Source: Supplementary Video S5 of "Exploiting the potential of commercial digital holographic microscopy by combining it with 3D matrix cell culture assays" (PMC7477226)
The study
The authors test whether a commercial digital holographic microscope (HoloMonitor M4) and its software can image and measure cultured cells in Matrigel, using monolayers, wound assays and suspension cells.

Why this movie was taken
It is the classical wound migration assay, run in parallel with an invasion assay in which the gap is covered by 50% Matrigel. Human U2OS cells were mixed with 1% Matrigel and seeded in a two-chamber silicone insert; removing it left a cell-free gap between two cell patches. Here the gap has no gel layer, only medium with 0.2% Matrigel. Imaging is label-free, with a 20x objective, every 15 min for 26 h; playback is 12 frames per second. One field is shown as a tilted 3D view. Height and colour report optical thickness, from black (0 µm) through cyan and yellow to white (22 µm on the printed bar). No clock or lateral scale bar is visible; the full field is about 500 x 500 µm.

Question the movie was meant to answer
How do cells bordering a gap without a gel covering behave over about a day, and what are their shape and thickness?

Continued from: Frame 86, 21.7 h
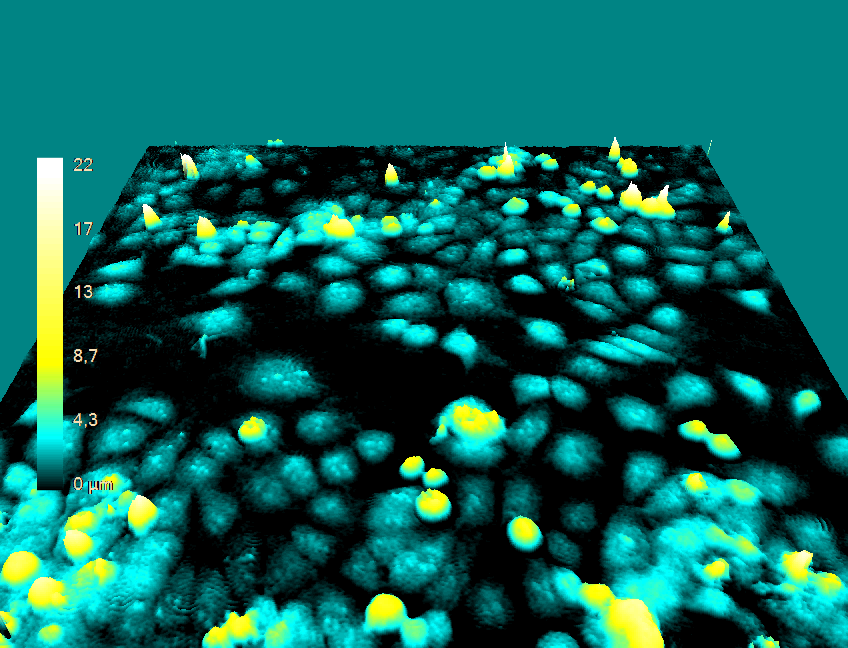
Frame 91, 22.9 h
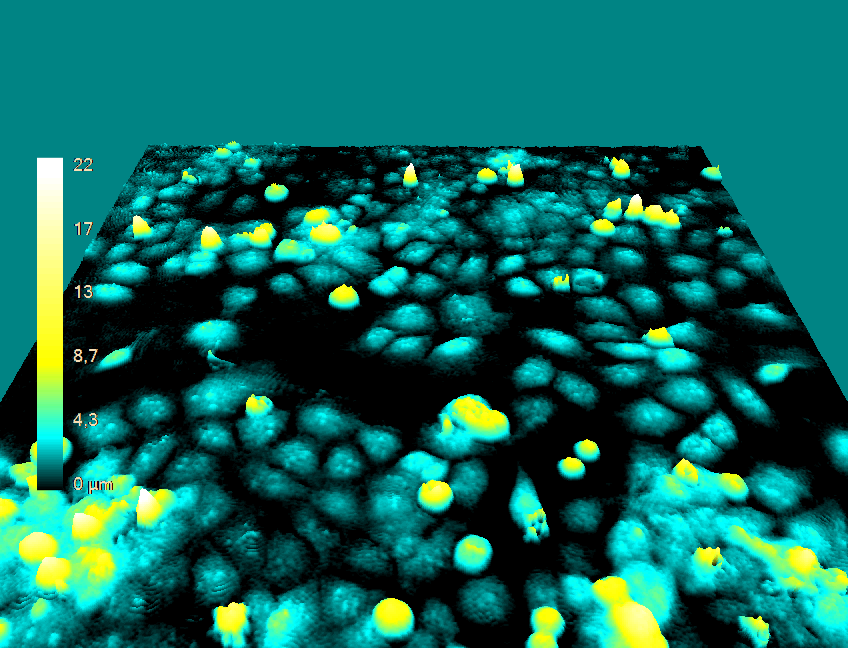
Mitosis keeps adding cells at both fronts while migration nearly stalls, so the opening persists. On the near side, a flat cell still spread at 21.9 h is a sphere above 8.7 µm at 22.2 h, ringed by bare substrate as its adhesive footprint withdraws, and is two bodies at 22.9 h. The necked pair is already low at 21.9 h and re-spreads as two touching cells, confirming cytokinesis. A far-side cell repeats this quickly: round at 22.4 h, two bodies at 22.7 h, low at 22.9 h. Another rounds by 22.9 h, and one cell among the parallel spindles thickens from 22.7 h; both may be entering mitosis.

One near-side cell, round for hours and never split, turns irregular at 22.7 h and is a cluster of ragged fragments at 22.9 h, which favours blebbing death over a late division. The flat cell it had rested against since before 22 h stays intact, thickens and draws into a taper beside the fragments; this neighbour may be starting to round.

The broad, flat leader spreads sideways, and the triangular scout opposite realigns along the gap, so neither closes it.

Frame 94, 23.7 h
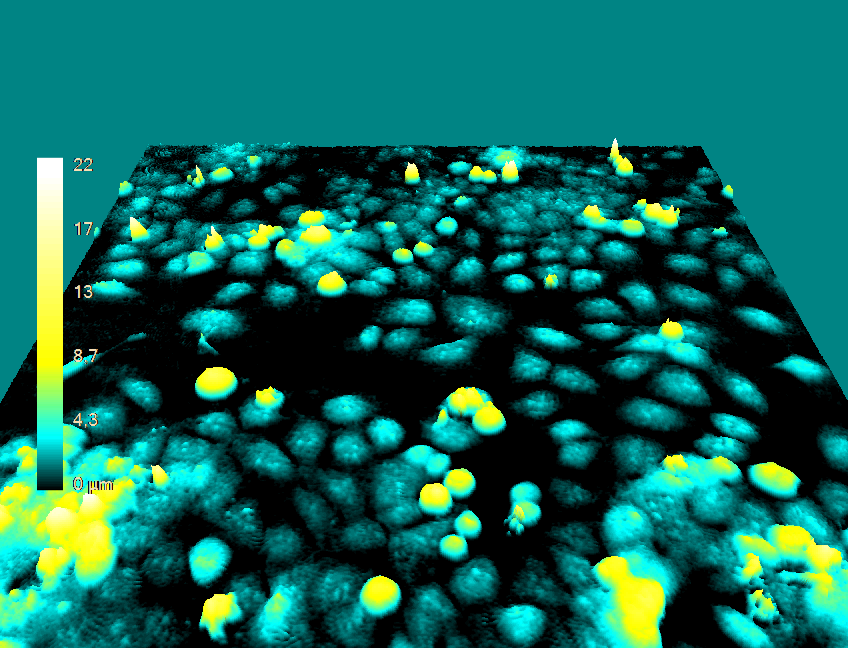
Mitosis now removes a leading migrator from the near border, so the gap locally reopens. The broad, flat leader withdraws its margin and thickens by 23.2 h, still tapering toward one side, and is a dome above 8.7 µm from 23.5 h, surrounded by bare substrate. Adhesion disassembly and cortical actomyosin tension probably drive this collapse; it has not yet divided.

Farther back, a round cell carries a thicker band across it until 23.5 h and is two bodies at 23.7 h. The band may be a metaphase plate, though unlabelled optical thickness cannot prove it. The pair born by 22.9 h spreads into flat neighbouring cells, and a far-side cell behind the front thickens and splits by 23.7 h.

The tapered cell next to the fragmented body divides normally: it is round with a similar band at 23.2 h, two bodies at 23.5 h and two low, touching cells at 23.7 h. The fragments stay beside the daughters, so death of one cell did not stop mitosis in the cell touching it. Nearby, a border cell extends a thin sheet at 23.5 h and loses it by 23.7 h, so protrusion brings no lasting advance.

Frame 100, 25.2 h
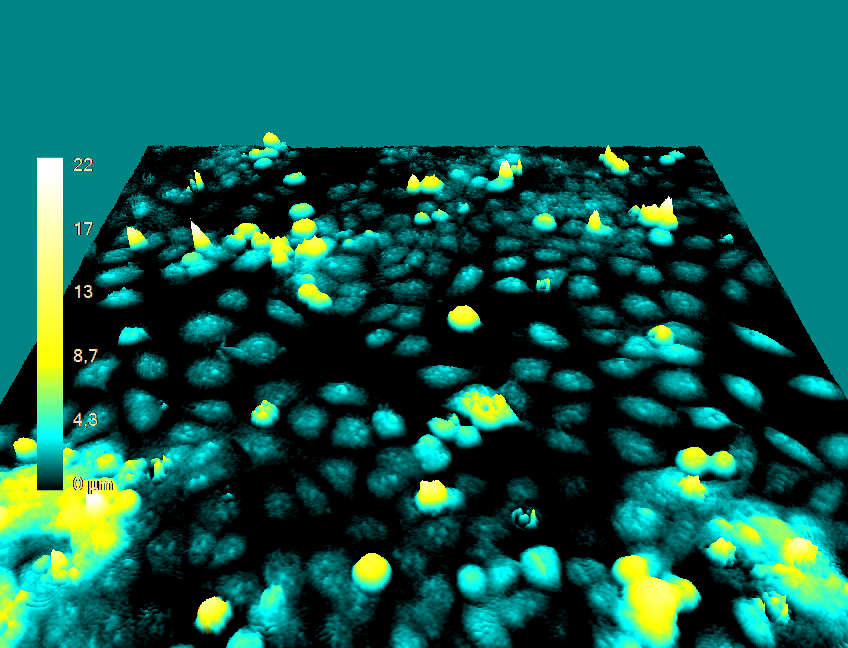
Mitosis returns a leading migrator to the near border as two cells, so the opening that its rounding created refills. The domed leader splits by 24.0 h, and its low daughters spread from 24.2 h, one ending gapward with a thin process, probably through renewed integrin adhesion and actin protrusion. Opposite, one cell rounds, splits and flattens between 24.0 and 24.7 h, while a neighbour round since 22.9 h divides only at 25.0 h, so the length of mitosis varies between adjacent cells. A broad far-side scout is a dome above 8.7 µm by 25.0 h, probably entering mitosis, which again widens the gap locally.

Farther back on the near side, a rounded cell shows a narrow thick band at 24.2–24.5 h, probably a metaphase plate, and is two daughters at 25.0 h. They lie beside a larger cell that has thickened and itself shows a band at 25.2 h. Another near-side cell, rounded only since 23.2 h, divides by 24.2 h against a long-rounded neighbour that stays single. The fragmented body dwindles to a ragged remnant, favouring death. Dark lanes still separate the patches.

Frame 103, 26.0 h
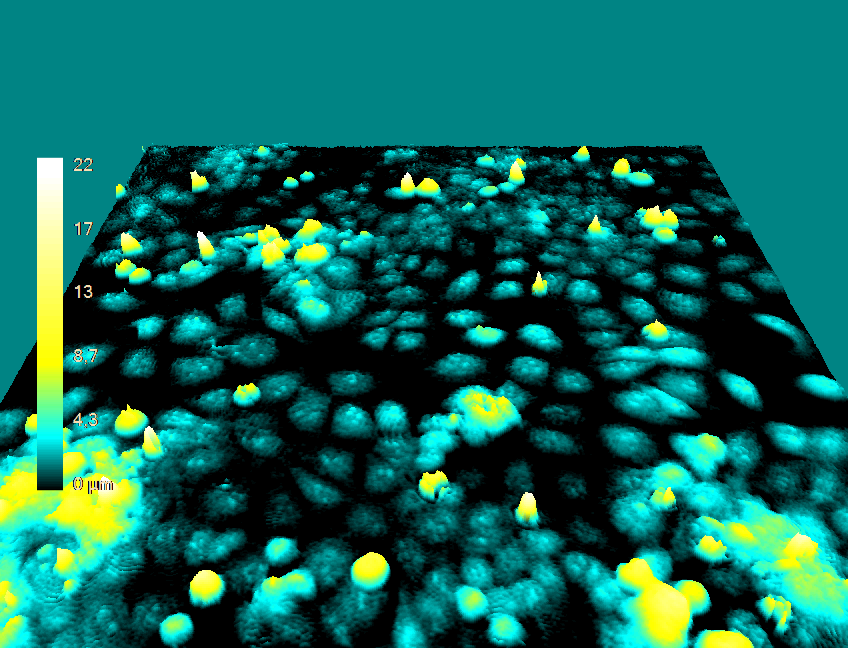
Mitosis, more than migration, is what still changes the border as the movie ends. The domed far-side scout divides: it is single at 25.2 h, two bodies lying one ahead of the other at 25.5 h, and low, separate cells by 25.7–26.0 h. Its daughters therefore reoccupy the space that rounding had opened, probably as cortical tension falls and adhesions rebuild. Another far-side cell is flat at 25.2 h, round at 25.5–25.7 h and paired at 26.0 h. On the near side, the cell with a single thick band at 25.2 h carries two parallel bands at 25.5 h and is two low cells at 25.7 h, the order expected of metaphase, anaphase and daughter cells. A flat near-side cell rounds by 25.5 h but remains single.

A long-rounded near-side cell never divides here, nor does the compact cell among the parallel spindles, thick since 22.7 h; arrest or poor attachment remains open for both.

The ragged remnant becomes a tall peak at 25.7 h, while another long-rounded body breaks up in the phase signal; such jumps probably reflect phase error, so their heights cannot establish death.

After 26 h, cells from both sides populate the former gap but remain loosely packed, with lanes that look bare, though very thin lamellae could escape detection.

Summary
Lifting the insert frees U2OS border cells to move onto bare substrate. At 0 h two patches face an empty gap. By 3.3 h both borders have loosened, and cells advance singly or in small groups, often turning or stalling. Actin protrusion, integrin adhesion and myosin pulling probably drive this, though none is visible here.

Division accompanies migration almost from the start: cells round, split and re-flatten, usually within one to two hours. A near-side cell does so at 2.0–2.8 h, one on each side by 8.9 h, and many more from 10 h onward. Rounding takes a leader out of migration, as at 23.2–24.0 h, then returns two cells that spread over the space.

The opening narrows steadily rather than in one burst: its median width falls from about 410 µm at 3 h to 220 µm at 15 h and 110 µm at 20 h, roughly 15–20 µm per hour for both borders together. Daughters of one near-side leader meet the opposing scouts at 20.4–21.7 h. After about 21 h closure nearly stops while division continues. By 26.0 h cells from both sides populate the former gap, loosely, with lanes that look bare.

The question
The movie answers this well for behaviour and partly for thickness. Border cells without a gel cover migrate as loosely coupled individuals, divide often, and largely fill the gap in 26 h without forming a continuous sheet (0.0, 12.5, 16.8, 21.7 and 26.0 h). Most migrating cells are low domes, angular cells or spindles of roughly 2–6 µm optical thickness, typically peaking near 3–4 µm; rounded dividing cells usually exceed 8.7 µm, and some persistent bodies approach 22 µm.

Absolute thickness is less certain, because it depends on refractive index and tall bodies show phase errors. Widths assume a field about 500 µm across and miss very thin lamellae; the first is a minimum, since the field barely contains the gap. The shares of migration and division were not separated. In the companion gel-covered movie the opening is still about 300 of 370 µm after the same number of frames, and the leaders there are more elongated with long thin processes, so the gel probably slows entry, if both were sampled equally often.

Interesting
1. Some near-side cells stay round for hours, with different ends: one, round from 18.1 h, divides at 21.7 h; another, round from about 17 h, breaks into fragments at 22.7–22.9 h while the cell touching it divides normally; a third stays single to the end. Slow mitosis, death after arrest and poor attachment may all be present. The outcomes are fairly certain, the causes unknown. Histone-H2B and tubulin reporters with a death dye would separate these.

2. Opposing cells meet at 20.4–21.7 h without visible retraction and settle as parallel spindles. Contact inhibition of locomotion may be weak here, or crowding may limit turning. Confidence is low, from one encounter at 15 min intervals. Faster imaging of sparse pairs, with and without N-cadherin or Eph receptor knockdown, would test it.

3. Thick clusters persist behind the near border, and the area thicker than 5 µm in one grows about threefold from 16.8 to 26.0 h, while neighbouring cells spread into space. Cells may be piling up, adhering around dying cells, or held by residual Matrigel; some of the growth may be the cluster moving into view. The enlargement is moderately certain, multilayering only a guess. Confocal stacks with nuclear, viability and laminin labels would tell.

